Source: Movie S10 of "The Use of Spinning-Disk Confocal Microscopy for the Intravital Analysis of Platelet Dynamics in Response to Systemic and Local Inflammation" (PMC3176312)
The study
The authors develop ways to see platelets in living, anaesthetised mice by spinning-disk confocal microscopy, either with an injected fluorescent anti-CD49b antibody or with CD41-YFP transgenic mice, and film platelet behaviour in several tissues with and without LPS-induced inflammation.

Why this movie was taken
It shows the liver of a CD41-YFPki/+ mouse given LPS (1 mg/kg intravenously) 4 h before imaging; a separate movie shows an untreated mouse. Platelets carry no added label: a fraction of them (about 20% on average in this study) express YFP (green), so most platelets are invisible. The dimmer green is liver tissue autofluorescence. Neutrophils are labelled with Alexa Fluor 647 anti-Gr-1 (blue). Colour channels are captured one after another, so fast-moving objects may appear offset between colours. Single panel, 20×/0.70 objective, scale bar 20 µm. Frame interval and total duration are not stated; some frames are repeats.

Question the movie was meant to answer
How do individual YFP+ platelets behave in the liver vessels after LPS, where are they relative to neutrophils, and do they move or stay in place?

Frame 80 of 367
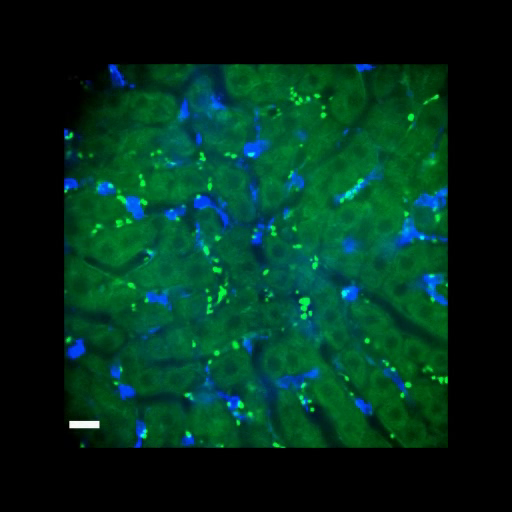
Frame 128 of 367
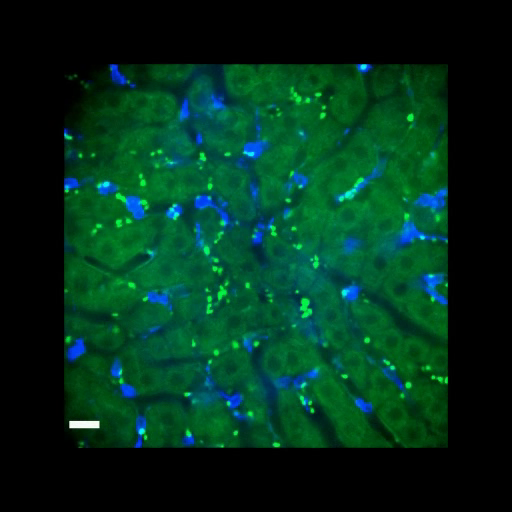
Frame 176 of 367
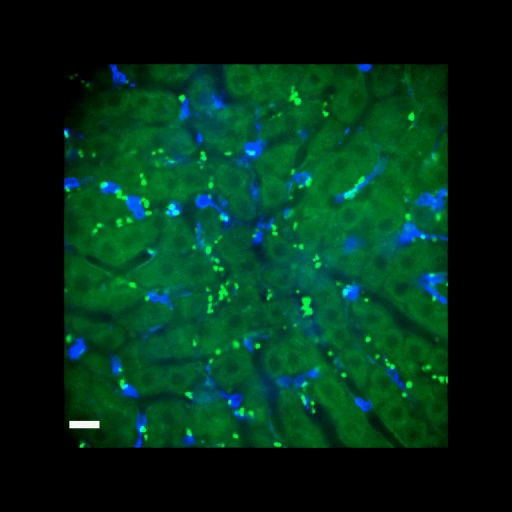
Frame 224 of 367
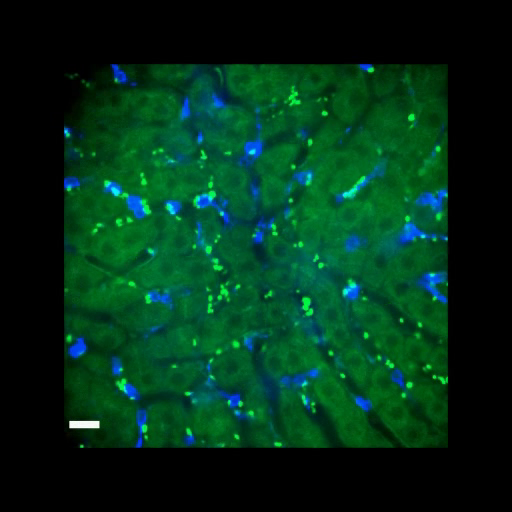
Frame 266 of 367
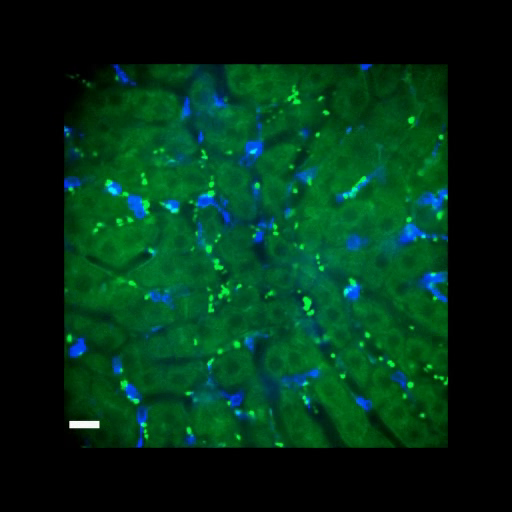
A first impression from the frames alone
The end neutrophil loads YFP signal and advances toward its neighbour, against the inferred flow. Seen: this neutrophil is rounded with little overlapping YFP through about frame 73. A YFP spot appears on it at 80-94. Its overlapping YFP then enlarges and persists to the end, while the cell elongates and its body shifts toward the two-lobed neighbour by roughly 8 µm (rough estimate from the close-ups). The platelet bridge between the two cells thins to a few dots, and one YFP+ dot sits at the cell's outer, trailing end. The notes describe a platelet moving along this cell but not its displacement. Established: crawling neutrophils can carry platelets at the uropod, and platelet contact can polarise neutrophils. Inference: platelet loading may have triggered or accompanied polarised crawling. Alternatively, the cell was already crawling and swept up bridge platelets. If local flow really runs outward, passive drag would move it the other way.

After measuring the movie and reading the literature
One neutrophil creeps upstream, platelets slip rearward
In an inflamed mouse liver, one white blood cell crept about 6.5 µm along a capillary, probably against the blood flow, while visible platelets shifted the other way or stayed put and ended up on its middle and rear; it began moving before the lasting visible platelet load arrived, and no other cell counted showed the whole sequence.

Three tests are missing: a flow tracer, a label for all platelets and a known frame interval. The cause of this event is therefore untested, and the full sequence was seen in one cell.

What is seen is clear. A neutrophil at the outer end of a chain in an LPS-inflamed liver sinusoid gains lasting YFP platelets and shifts toward its neighbour. After removing local tissue drift it advances 6.6 µm by frame 240, then holds; a second drift estimate gives 8.2 µm, while the neighbour moves 0.8 µm. Front and rear edges both advance, so it is not only stretching.

The cell was still through frame 36 and had gone 1.6 µm by frame 78. Lasting YFP arrives at frame 84. The cell then pauses until about 126 and only afterwards makes most of its advance. This argues against the lasting load starting the movement. A smaller YFP dot touched the front around onset, and about four in five platelets are unlabelled, so an earlier trigger is not excluded.

The platelets move against the cell. One dot drifts outward, then stays nearly fixed in tissue while the rear catches up. A bridge dot moves 5 µm outward onto the advancing cell. Slow short-lived spots link outward 101 times and inward 33 across the field, 24 to 9 in this sinusoid, and the bias survives other settings. So the cell probably crawled upstream with platelets carried downstream over it. Rearward transport by the cell's own surface would look the same here.

Counts speak against a general rule. Of six S10 neutrophils moving inward, only this one gained YFP; of four gaining more than 10 px, only this one moved inward. In S11, two of five selected cells showed YFP going front to rear during advance, but neither kept more YFP, and nearby spot directions disagreed between the two. In untreated S9 one of three neutrophils moved without YFP at start or end. Displacement and YFP gain are uncorrelated in S10 (n=25) and S11 (n=22).

The source paper already reports platelets flowing over neutrophils to a downstream edge, and upstream crawling is known in culture (PMC10503216). What remains is the measured order and opposite motion in one cell: a modest new case of known behaviours.

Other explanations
1. Platelet contact triggered crawling. For: a transient YFP dot sits at the front during about frames 24-60, overlapping onset. Against: motion precedes the lasting load and pauses after it; displacement and YFP gain are uncorrelated (S10 rho -0.30, p 0.15, n=25; S11 rho -0.12, p 0.59, n=22). Invisible platelets keep it open. About 12%.
2. Rearward transport by the neutrophil's own surface instead of drag. For: dots go rearward in the cell frame; in S11, near one of the two look-alike cells, spots link with the cell's motion 4 versus 1, yet YFP went rearward. Near the other they run against it, 3 versus 1. These counts are too small to decide. Against: free platelets in the target's sinusoid move the same way without a neutrophil. May coexist; as main cause about 25%, and this overlaps the crawling explanation.
3. Tissue drift. Against: measured and removed; the neighbour moved only 0.8 µm. Under 3%.
4. Passive push by flow. Needs inward flow; the outward bias argues against. About 8%.
5. Cell tilting or rising through the focal plane. Could add to shape and overlap, but both edges advance about 6 µm. About 5%.
6. An effect of the Gr-1 antibody cannot be tested here.

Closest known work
PMC3176312 (source, opened) is nearest: same tissue and treatment, platelets sliding over neutrophils to a downstream edge. Left as new: one cell's measured advance, opposite to its platelets, and its start before the lasting visible load.
PMC10503216 (opened): neutrophils on cultured endothelium crawl against flow about half the time, needing ICAM-2; in vitro, platelets not the subject.
PMC5116072 (opened): platelets bind intravascular neutrophils through PSGL-1, possibly at the uropod, and platelet thromboxane promotes crawling; infected lung, no single-cell order in the passages read.
PMC6255980 (passages opened): review of platelets in leukocyte recruitment.
PMC4007766 and PMC3603207 (abstracts only): intraluminal neutrophil crawling.
PMC2772164 (Hidalgo 2009) and PMC4280847 were unavailable; their relevance is from memory only.

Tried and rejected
Drift as the cause: removed, motion stays. Threshold artefact: three thresholds agree. Loading predicts displacement: no correlation in S10 or S11; weak negative, since cells merge and are irregular. Inward crawling as a field-wide rule: of 13 S10 neutrophils moving over 3 µm, 6 went inward by 2.5 µm or more, 3 outward by that much, 4 mostly sideways; one 12 µm track may be a merge. Upstream movement in S11: 1 of 2 look-alikes had spots mostly against it, the other mostly with it. First all-cell track mis-estimated the neighbour's drift (17 µm); the repeat gave 0.8 µm. A check failed on a syntax error; a check ran the test. No frame interval was recovered, so no speeds are given.

